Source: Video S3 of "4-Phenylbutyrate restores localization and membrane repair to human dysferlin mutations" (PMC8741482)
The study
The authors test how patient missense mutations in dysferlin (DYSF), a muscle membrane protein involved in membrane repair, affect its localization and function, and whether small molecules alter this.

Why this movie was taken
It is part of setting up the laser-wounding assay, alongside movies of untransfected and wild-type-DYSF cells. GREG cells are DYSF-deficient mouse myoblasts; here they were transfected with human DYSF L1341P, a patient mutation, sorted for DsRed, and differentiated into myotubes for 48 h. No drug treatment is mentioned. Green is FM1-43, a normally membrane-impermeant dye in the calcium-containing bath; its uptake into the cell is the readout. A 405 nm laser irradiates a membrane region for 5-10 s. The white arrow probably marks the wound site, as arrowheads do in the paper's figures. Single-panel confocal view at room temperature; imaging begins before wounding, frames 1.1 s apart, about 3 min. No scale given.

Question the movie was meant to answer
How does FM1-43 signal in a myotube expressing this DYSF variant behave over time after a laser wound?

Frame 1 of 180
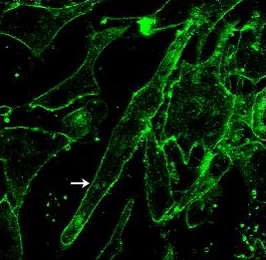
The target is an elongated myotube, differentiated from dysferlin-deficient myoblasts and lying among other myotubes and flatter cells. Its plasma membrane separates calcium-rich medium from a low-calcium cytoplasm. A tear lets calcium rush in, which in healthy muscle recruits dysferlin, annexins and vesicle or membrane material to reseal the hole within seconds to minutes. Dysferlin senses calcium and binds phospholipid through its C2 domains. In other work, L1341P dysferlin is mislocalized, accumulating in the ER instead of reaching the plasma membrane, so repair may falter here; this movie shows neither the protein nor its location.

FM1-43 inserts into the outer leaflet and fluoresces strongly in lipid, but its charged head keeps it from crossing an intact bilayer. Through a wound, it would reach the far larger area of internal membranes, so continuing uptake would suggest an open lesion and a plateau would suggest sealing.

The myotube still appears intact: the dye traces a thin, continuous rim, including at the arrow, around a mostly dim interior. Patchy signal near its rounded tip and scattered puncta probably reflect endocytosed dye or membrane folds and overlap, since there is no focal accumulation at the arrow. This is the pre-wound baseline.

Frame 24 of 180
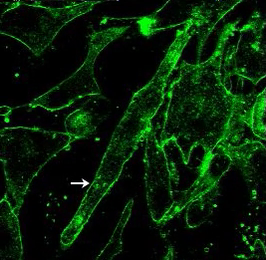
The myotube has most likely just been wounded and is starting to take up FM1-43 at the arrow. For the first 10 s or so, the puncta just inside the arrow hardly change. Then, at about 11 s, they dim abruptly, as expected if the laser bleaches dye in its spot, and from there they brighten faster than any other part of the fibre. By about 25 s this patch has nearly doubled, including a bright spot close under the membrane that was faint at baseline. The simplest reading is a small lesion that lets dye reach the nearest internal membranes. The frames do not mark the pulse, so its timing is inferred from this local dip and rise.

The membrane rim stays continuous past the arrow and no broad front spreads inward, so the opening is probably small. Wounding can also trigger rapid endocytosis in muscle fibres [PMC3776555], which could add to the local puncta.

Away from the arrow, the rounded tip and the far end gain label too, but they were already gaining before the pulse and do not speed up clearly after it. That part is a background uptake independent of the wound. The small cell beside the myotube draws in and sharpens its rounded body while its thin outer margin fades, with no sign of injury.

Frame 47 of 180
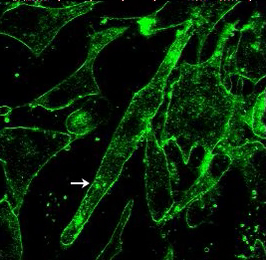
The wounded myotube keeps loading FM1-43, still most strongly at the arrow. Between about 25 and 50 s the patch inside the arrow gains more than any segment between it and the nucleus-like oval, and it grows by nearly half again while the membrane rim beside it stays continuous. The rise there is slower than in the first seconds after the probable pulse, which would fit a lesion that is narrowing, or nearby membranes that are filling up; the dye signal cannot separate the two.

Label now builds as fine puncta on both sides of the arrow, toward the rounded tip and toward the middle of the fibre. Spread through the cytoplasm from the entry site would do this, but the far end gains at a similar pace although it lies well away, so part of the rise is the background uptake that preceded the pulse. The narrow myotube alongside gains far less, and the small rounded cell brightens moderately as its body comes into sharper outline.

The result is a focal response laid over slow, distributed uptake. A large open tear would have flooded the fibre from the arrow, and that has not happened. Whether L1341P dysferlin restrains the leak cannot be told from one cell.

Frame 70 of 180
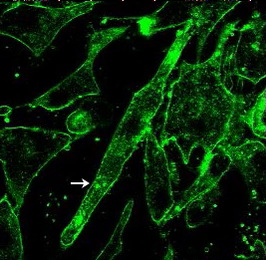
The myotube continues to take up FM1-43 without a pause between about 50 and 76 s. The patch inside the arrow still strengthens, by about a fifth, and the middle segment now gains at least as fast, filling with a fine haze of puncta. This order, arrow first and middle later, fits dye or labelled membrane moving slowly along the fibre from the wound. The membrane rim stays continuous past the arrow, so the entry site is probably small.

The far end also keeps brightening, although it lies beyond the nucleus-like oval and the segment just past that oval has gained less. Dye spreading only from the arrow should not skip over that segment, so the far end probably loads by background uptake, or holds more membrane to label.

The broad flat cell alongside gains only slightly, which argues against a field-wide brightening large enough to explain the fibre. No levelling of the kind expected from a completed reseal is seen yet, but a slow rise could also be dye redistributing after closure, so this does not yet prove that L1341P fails.

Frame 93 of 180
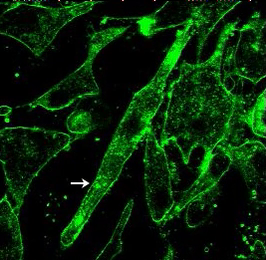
The myotube still takes up FM1-43 steadily between about 76 and 101 s. The middle segment is now among its fastest-gaining parts and rises by more than a quarter, while the patch inside the arrow keeps brightening at a slightly lower pace. The segment beyond the nucleus-like oval begins to gain more quickly than before, so label appears to be advancing from the wound side past the nucleus. The oval itself stays much dimmer than the cytoplasm around it, as expected if the dye binds cytoplasmic membranes and has few membranes to bind inside a nucleus.

The rim remains continuous past the arrow and there is no abrupt step, which again points to a small or slowly leaking lesion and not a wide tear.

Unwounded cells gain too: the broad flat cell is a little grainier and a forked cell near the small rounded one brightens inside. Their gains are several-fold smaller in absolute terms, so shared endocytosis accounts for part of the myotube's rise but probably not most of it. Persisting uptake some 90 s after the probable pulse is what slow or incomplete resealing would give, though labelled membrane moving within the fibre could prolong the rise.

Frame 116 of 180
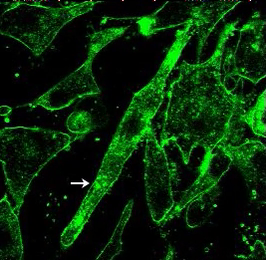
The myotube keeps gaining FM1-43 between about 101 and 126 s at nearly the same pace as before, with no plateau. The patch inside the arrow and the middle segment both brighten clearly, and the segment beyond the nucleus-like oval now gains almost as fast. The whole interior is therefore converging on a dense cytoplasmic label while the oval, probably a nucleus, stays comparatively dim. The rim is still continuous past the arrow.

In healthy muscle, resealing within seconds to a minute or so would be expected to cut off further entry. Continued loading nearly two minutes after the probable pulse fits a lesion that remains slightly open, and it also fits labelled membrane being carried through the fibre after a late closure.

The broad flat neighbour gains a little as its puncta shift and blink, and the forked cell brightens somewhat faster than before. Background uptake is therefore continuing in uninjured cells, which limits how much of the myotube's rise can be charged to the wound or to L1341P.

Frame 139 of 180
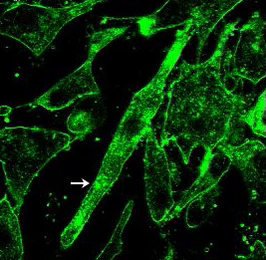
Uptake in the myotube slows near the wound between about 126 and 152 s but does not stop. The patch inside the arrow and the middle segment gain at little more than half their earlier pace, while the segment beyond the nucleus-like oval continues at full pace and is now the fastest-gaining part. A later rise with distance from the arrow is what slow spread through a crowded, membrane-filled fibre would produce. The slowdown near the wound could mean that the lesion is closing or that local membranes are approaching saturation with dye.

The far end brightens only slightly, partly because it is nearing the top of the display range, so its apparent levelling should not be read as repair. The rim stays continuous past the arrow and the oval stays dim, so the fibre is still intact enough to keep its outline.

The broad flat neighbour and the forked cell also gain a little, without an arrow. The myotube is therefore slowly approaching saturation or closure, with background uptake underneath, and neither outcome can be assigned to L1341P dysferlin from this cell alone.

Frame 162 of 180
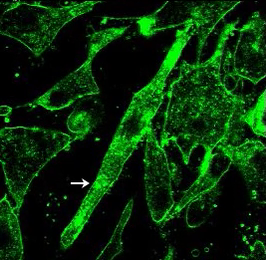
The myotube goes on gaining FM1-43 slowly between about 152 and 177 s. Near the arrow the rise is small but real, the middle segment fills further, and the segment beyond the nucleus-like oval still gains the most. The fibre is thus filling out toward an even label, with the oval left as a darker island, and its rim stays continuous past the arrow.

The gain beside the arrow is now only a fraction of that in the first seconds after the probable pulse. A lesion that is nearly closed would do this, and so would internal membranes close to saturation. Either way, there is no second burst of entry and no sign that the fibre is rupturing or rounding up.

The broad flat neighbour gains modestly while its puncta rearrange and its own dim oval, probably a nucleus, stands out more clearly. Label collecting on cytoplasmic membranes in a cell away from the arrow supports endocytosis as a shared background, although a small focal change could also sharpen that oval. L1341P's contribution still needs the matched controls.

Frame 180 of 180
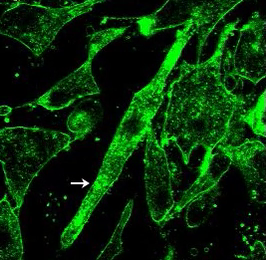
The myotube ends the recording still gaining a little FM1-43, with its outline intact. Between about 177 and 197 s the segment between the arrow and the nucleus-like oval brightens slightly further, the patch inside the arrow creeps up, and the segment beyond the oval gains more slowly than before. The oval remains the dimmest part of the fibre, and the rim is continuous past the arrow. Entry or redistribution is therefore close to, but not quite at, an end.

The small rounded cell's thin margin, which had faded early, is visible again, which favours a small focal shift over lasting edge retraction. In the broad flat neighbour the net change over this short interval is minor.

Overall, the myotube answered a probable pulse at about 11 s with a focal rise at the arrow, followed by about three minutes of slowing uptake that filled most of the fibre to several times its starting brightness. This fits a small lesion sealing slowly or incompletely, on top of background uptake that began before the pulse and also occurs in neighbours. The fibre avoided sudden flooding from an open tear. How far L1341P dysferlin helped or failed can be judged only against several timed traces from untransfected and wild-type cells.

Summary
The plasma membrane keeps FM1-43 outside a myotube. The dye lights up in lipid, so it outlines intact cells and labels internal membranes only when it enters through a wound or by endocytosis. In healthy muscle, calcium entering through a wound drives dysferlin-dependent resealing.

At 0 s the target had a thin labelled rim and a mostly dim interior, and its tip and far end were already gaining label slowly. At about 11 s the puncta inside the arrow dimmed briefly and then brightened faster than the rest of the fibre, nearly doubling by 25 s. This is most likely the laser pulse and the start of dye entry. Label then built up in the middle of the fibre and, later, beyond a probable nucleus, which stayed dim. Uptake slowed near the arrow after about 126 s but never stopped. The arrow region and the middle ended about five times brighter than they began.

The rim stayed continuous and no sharp front swept the fibre, so the lesion was probably small. Unwounded neighbours also gained label, often two- to fourfold, but from a dim start and by much smaller amounts.

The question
Largely answered for this one cell. After the probable pulse, FM1-43 rises first and fastest at the arrow (frames 11 to 24), keeps rising at a lower rate through the middle of the recording (frames 24 to 116), then slows further without a flat plateau (frames 116 to 180). The segments just beyond the nucleus reach half their gain roughly 30 to 40 s after the arrow region does.

This fits slow or incomplete sealing of a small wound. Dye redistributing after closure, wound-triggered endocytosis [PMC3776555] and background uptake could each lengthen the rise. In the study's companion movies, what is probably the untransfected cell floods from its arrow within about 15 s of the same frame, whereas what is probably the wild-type-DYSF cell gains only weakly. This myotube starts slower than the first but gains much more than the second. Those are single cells, identified by file order and possibly displayed differently, so whether L1341P retains partial function needs replicate traces.

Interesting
1. The fibre's far end and rounded tip brighten early although they lie away from the arrow, and they were gaining before the pulse. They may hold dense internal membrane, greater thickness or active endocytosis. The gain is clear, the cause is uncertain, and the far end's late levelling is partly display saturation. Z-stacks with ER and endosome markers, with and without a pulse, would test this.

2. Neighbours without an arrow, including the broad flat cell, a forked cell and a cell at the edge of the field, also gain internal label. This could be constitutive endocytosis, or leakiness in dysferlin-deficient cells. I am fairly sure of the gain, unsure of the reason. Unwounded controls with an endocytosis inhibitor, plus an impermeant DNA dye to report leaks, would separate these.

3. Beside the broad flat cell, on the side away from the target, a thin membrane arc present at the start gradually bulges and becomes a closed ring by about 100 s, then persists. It could be a bleb, vacuole or extracellular vesicle, or a focal change; confidence is low. Fast z-stacks with a cytosolic marker would show whether it belongs to a cell.

